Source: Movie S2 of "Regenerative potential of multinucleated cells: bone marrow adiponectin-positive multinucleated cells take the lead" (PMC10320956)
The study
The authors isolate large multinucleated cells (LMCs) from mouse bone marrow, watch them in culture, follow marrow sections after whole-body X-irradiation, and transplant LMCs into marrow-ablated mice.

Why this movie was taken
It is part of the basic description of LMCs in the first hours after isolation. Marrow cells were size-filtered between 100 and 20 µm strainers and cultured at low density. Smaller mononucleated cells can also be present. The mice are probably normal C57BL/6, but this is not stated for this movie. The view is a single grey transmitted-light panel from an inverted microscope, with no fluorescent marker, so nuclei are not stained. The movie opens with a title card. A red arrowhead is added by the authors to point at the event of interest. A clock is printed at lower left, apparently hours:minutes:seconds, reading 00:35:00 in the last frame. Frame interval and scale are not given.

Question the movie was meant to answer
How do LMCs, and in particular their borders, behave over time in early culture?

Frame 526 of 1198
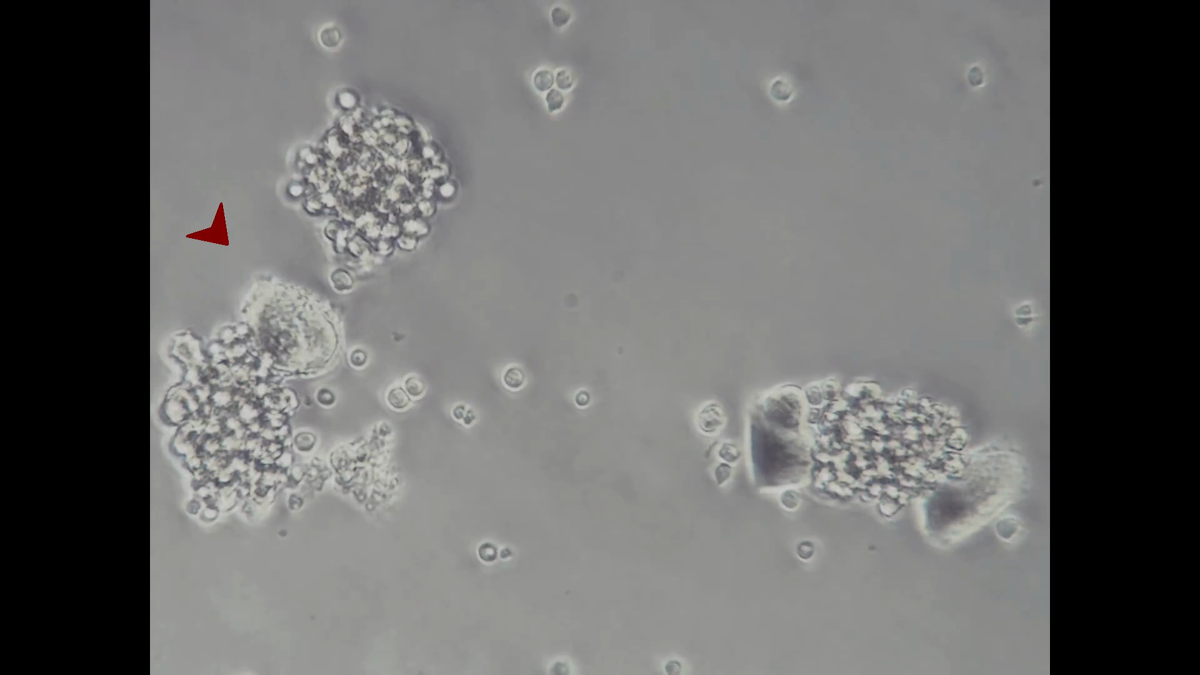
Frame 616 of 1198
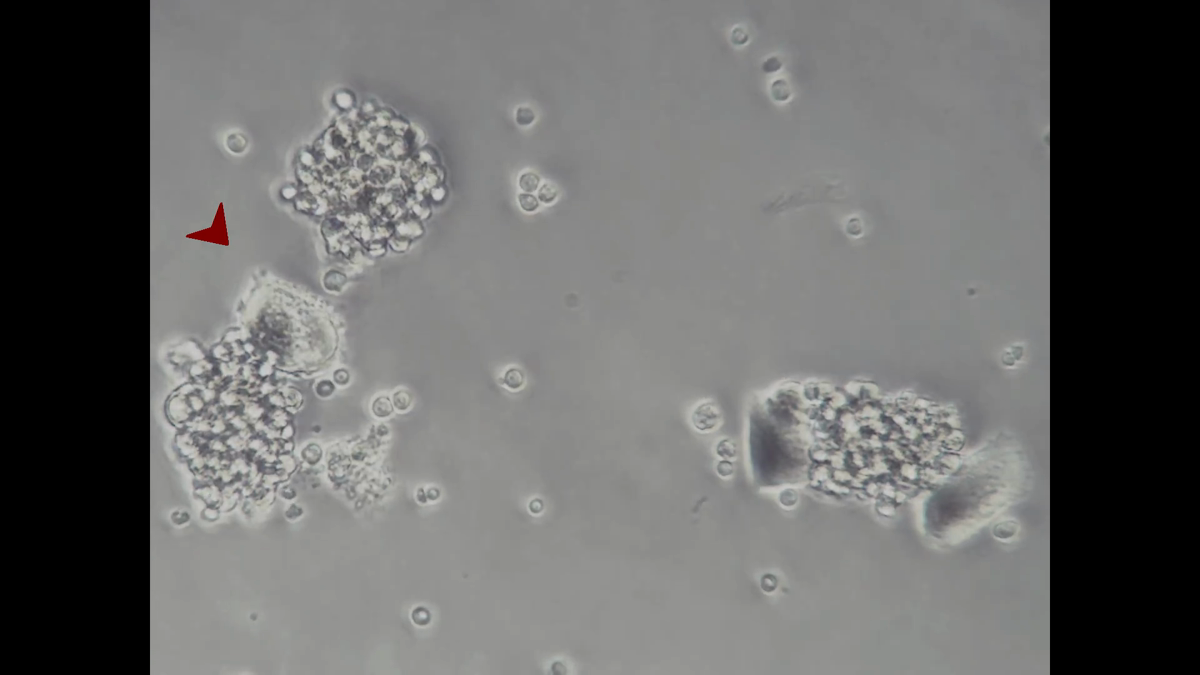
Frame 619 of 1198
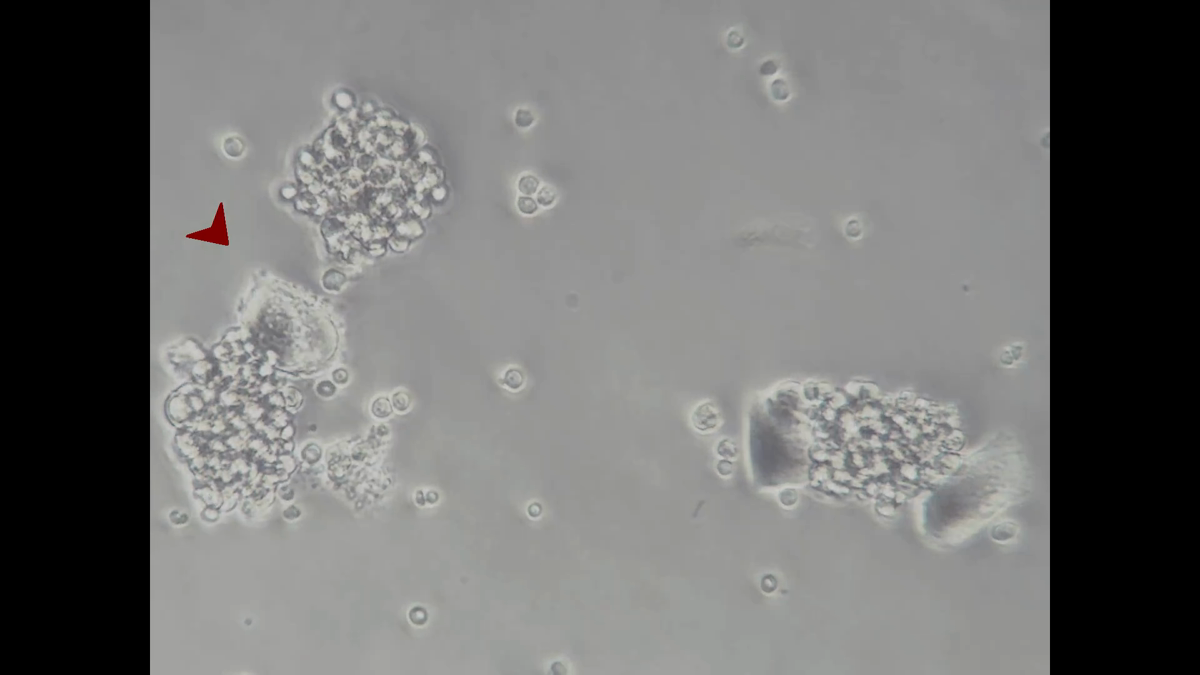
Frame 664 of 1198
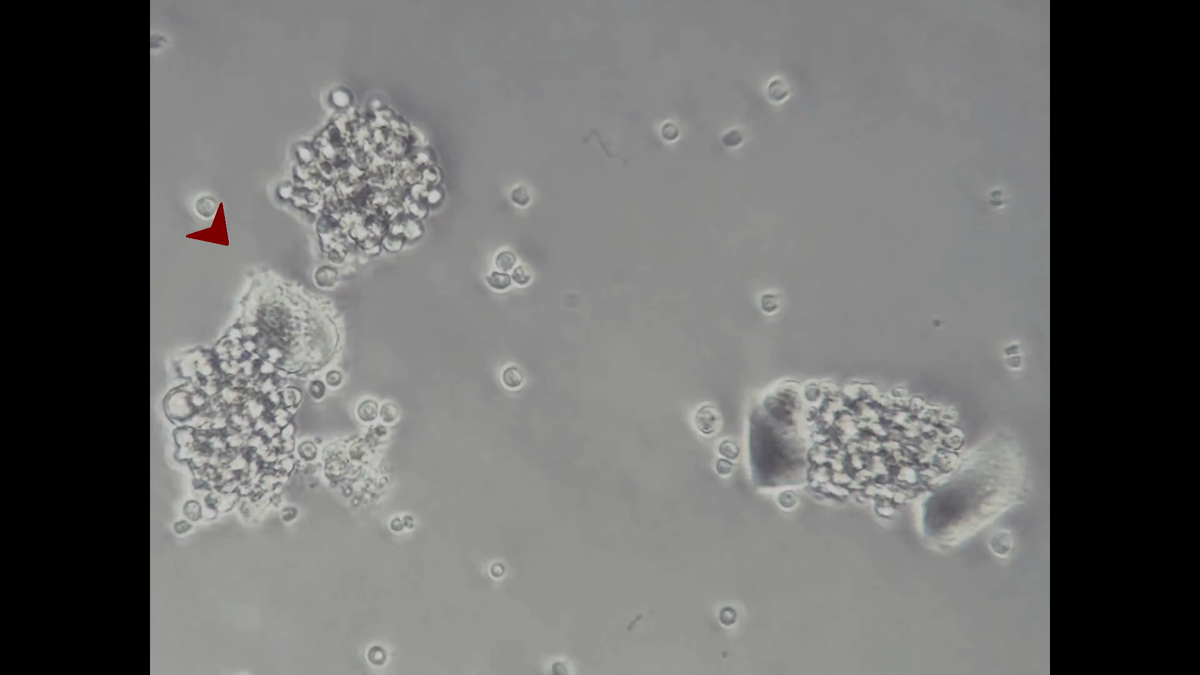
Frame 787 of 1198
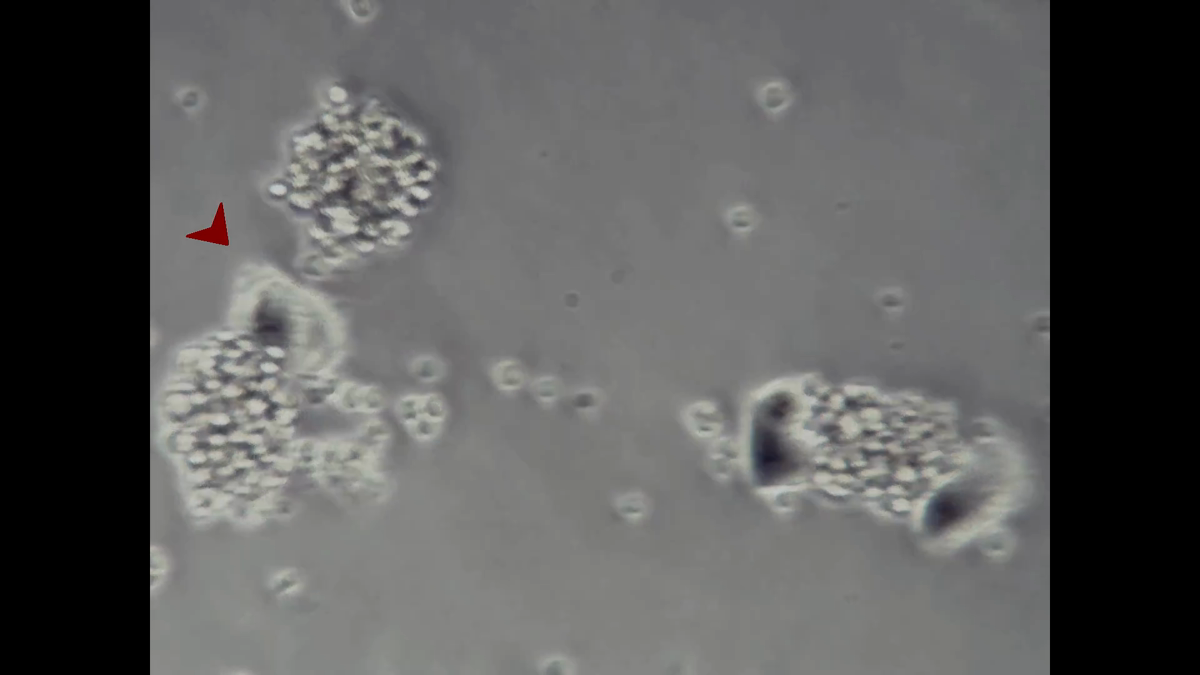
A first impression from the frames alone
A small cell and the tip of the giant cell's pseudopod converge until they touch. Seen: this cell first sits at the lower tip of the upper mass, about three small-cell diameters to one side of the giant cell's corner. It then moves outward along the mass, leaves it, and ends at the very tip of the extended sheet, where the outlines abut by about frames 1096-1195. Over the second half it travels roughly three of its own diameters, partly against the downward drift of free cells, while the corner also advances. The notes treat the crawling and the pseudopod separately. Inference: the cell may be following the sheet, a soluble cue or a shared adhesive track, or the giant cell may be extending toward it, or a thin process may be pulling it. With one pair, chance meeting of two independent movers is quite possible. No fusion or engulfment is seen.

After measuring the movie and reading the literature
A creeping small cell meets a spreading giant cell
In one movie, one small marrow cell that had been creeping leftward from the start ends up touching the corner of a spreading giant cell, and because that corner was already growing at a steady pace the meeting is more likely chance than a coordinated approach.

First, the limits. This is 1 small cell and 1 giant cell in 1 movie. Whether small cells end at pseudopod tips more often than elsewhere, and whether a thin tether exists, cannot be tested with these files.

The event is real. One small round cell is followed without a break from the lower edge of the upper cell mass to the upper corner of the spreading giant cell. Their phase halos meet at about frames 1063-1097 and stay together to the end, about three and a half minutes. The cell climbs while free cells are swept down and left. No other moving track of 48 climbs as fast, so this cell is attached or crawling, and that counts against simple drift.

A coordinated approach is not shown. The cell's leftward creep is already under way about 158 pixels from the corner and is not faster near it. The corner, established by frames 407-473, advances at 3.4-4.5 pixels per 100 frames in all 5 windows before contact, with no acceleration. The cell comes closest to the flank first; the flank does not reach out and the cell does not stop. The one other corner of this sheet also extends, with no cell before it. Leftward motion is general: 45 of 48 moving tracks, the upper mass, and a lone cell in open medium. The cell slides on after touching.

The coupling test is not clean. Corner advance and cell approach are slightly correlated in 3 of 4 versions (0.16-0.21, with 6-14% of shifted nulls as high) and negative in one; coupling added on purpose gives 0.62-0.78. Strong coupling would have been seen; weak coupling would not. The cell also keeps a fairly constant gap to the sheet's outline, so crawling along a shared track or a hidden thin margin stays the main rival.

In Movie S1, 1 small cell rests on the process tip of a large spindle-shaped cell for over a hundred frames and drifts off; none was seen in the sampled frames of Movie S3. So such a contact can be temporary.

Fig. 1E shows the end state unmarked, its arrowhead on the cell-free corner; the text does not mention the meeting. Figs 2, S2 and S3 do not show it. Small cells touching giant cells' extensions are known from osteoclast cultures and megakaryocytes. What is left is one unlabelled example with no outcome, so I score it low.

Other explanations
A. The cell crawls along a shared adhesive track or an unresolved thin margin of the sheet (about 22%). For: steady gap to the outline and climb against the flow. Against: it creeps the same way before it is near the sheet; no margin or process is resolved.
B. A soluble cue from the giant cell (about 8%). For: heading cosine to the corner 0.95-1.0 in the first three windows, and most steps are approaching. Against: that is also the general leftward direction; heading accuracy falls to 0.70-0.84 when close.
C. The giant cell reaches for the small cell (about 3%). For: slightly positive step correlation in 3 of 4 versions. Against: constant corner speed in 5 of 5 windows, no flank response, second corner grows without a target.
D. A thin tether pulls them together (about 4%). A pale veil is seen between the cell and the UPPER mass until ~801, none to the sheet; one below resolution is untested.
E. Overlap in different focal planes (about 1%). Both are in fair focus and outlines abut without crossing; membrane contact itself is untested.

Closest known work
Nearest: PMC3349023 (opened): live imaging of mouse marrow osteoclasts; cells migrate to each other and touch briefly by membrane extensions before fusion; small motile mononuclear cells cross bridges between giant cells. Same: a small marrow cell touching an extension of a giant cell. Differs: RANKL culture over days, followed by fusion or fission. Left as new: only one example in an unstained early marrow isolate, with a climb against fluid drift and no outcome recorded.
PMC7554939 (review, opened): mononuclear precursors migrate, collide and detach, and collided cells fuse very rarely; lamellipodial contact is a common fusion route. Same: collision at a lamella. Differs: identified lineage.
PMC6494422 (opened): neutrophils attach to megakaryocytes, including to protrusions, then enter. Same: marrow cell on a protrusion. Differs: labelled cells and entry, not seen here.
PMC10320956 (source, opened): shows the end state unmarked in Fig. 1E.

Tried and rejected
Change of identity: rejected by the continuous track. Repeated frames: none. Stage drift: the right-hand mass moves only ~5 px while the cell moves ~165. Pure transport by the bulk flow: rejected for 601-1000, since the cell climbs while free cells descend. Shared jitter with a lone slow cell: no step correlation. The first edge tracking was noisy; a check repeats it with outliers removed, but some windows are thin (248 degrees in 861-1050 has 21 points and reads -1.1; the 256 degree ray slows from 3.0 to 0.9 px/100 frames), and no ray gave a usable slope after contact, so whether growth stops on contact is not known. The second corner was read from kymographs by eye, not fitted. Code failures in checks and the end of 19. No micrometre speeds: the movie has no scale bar.

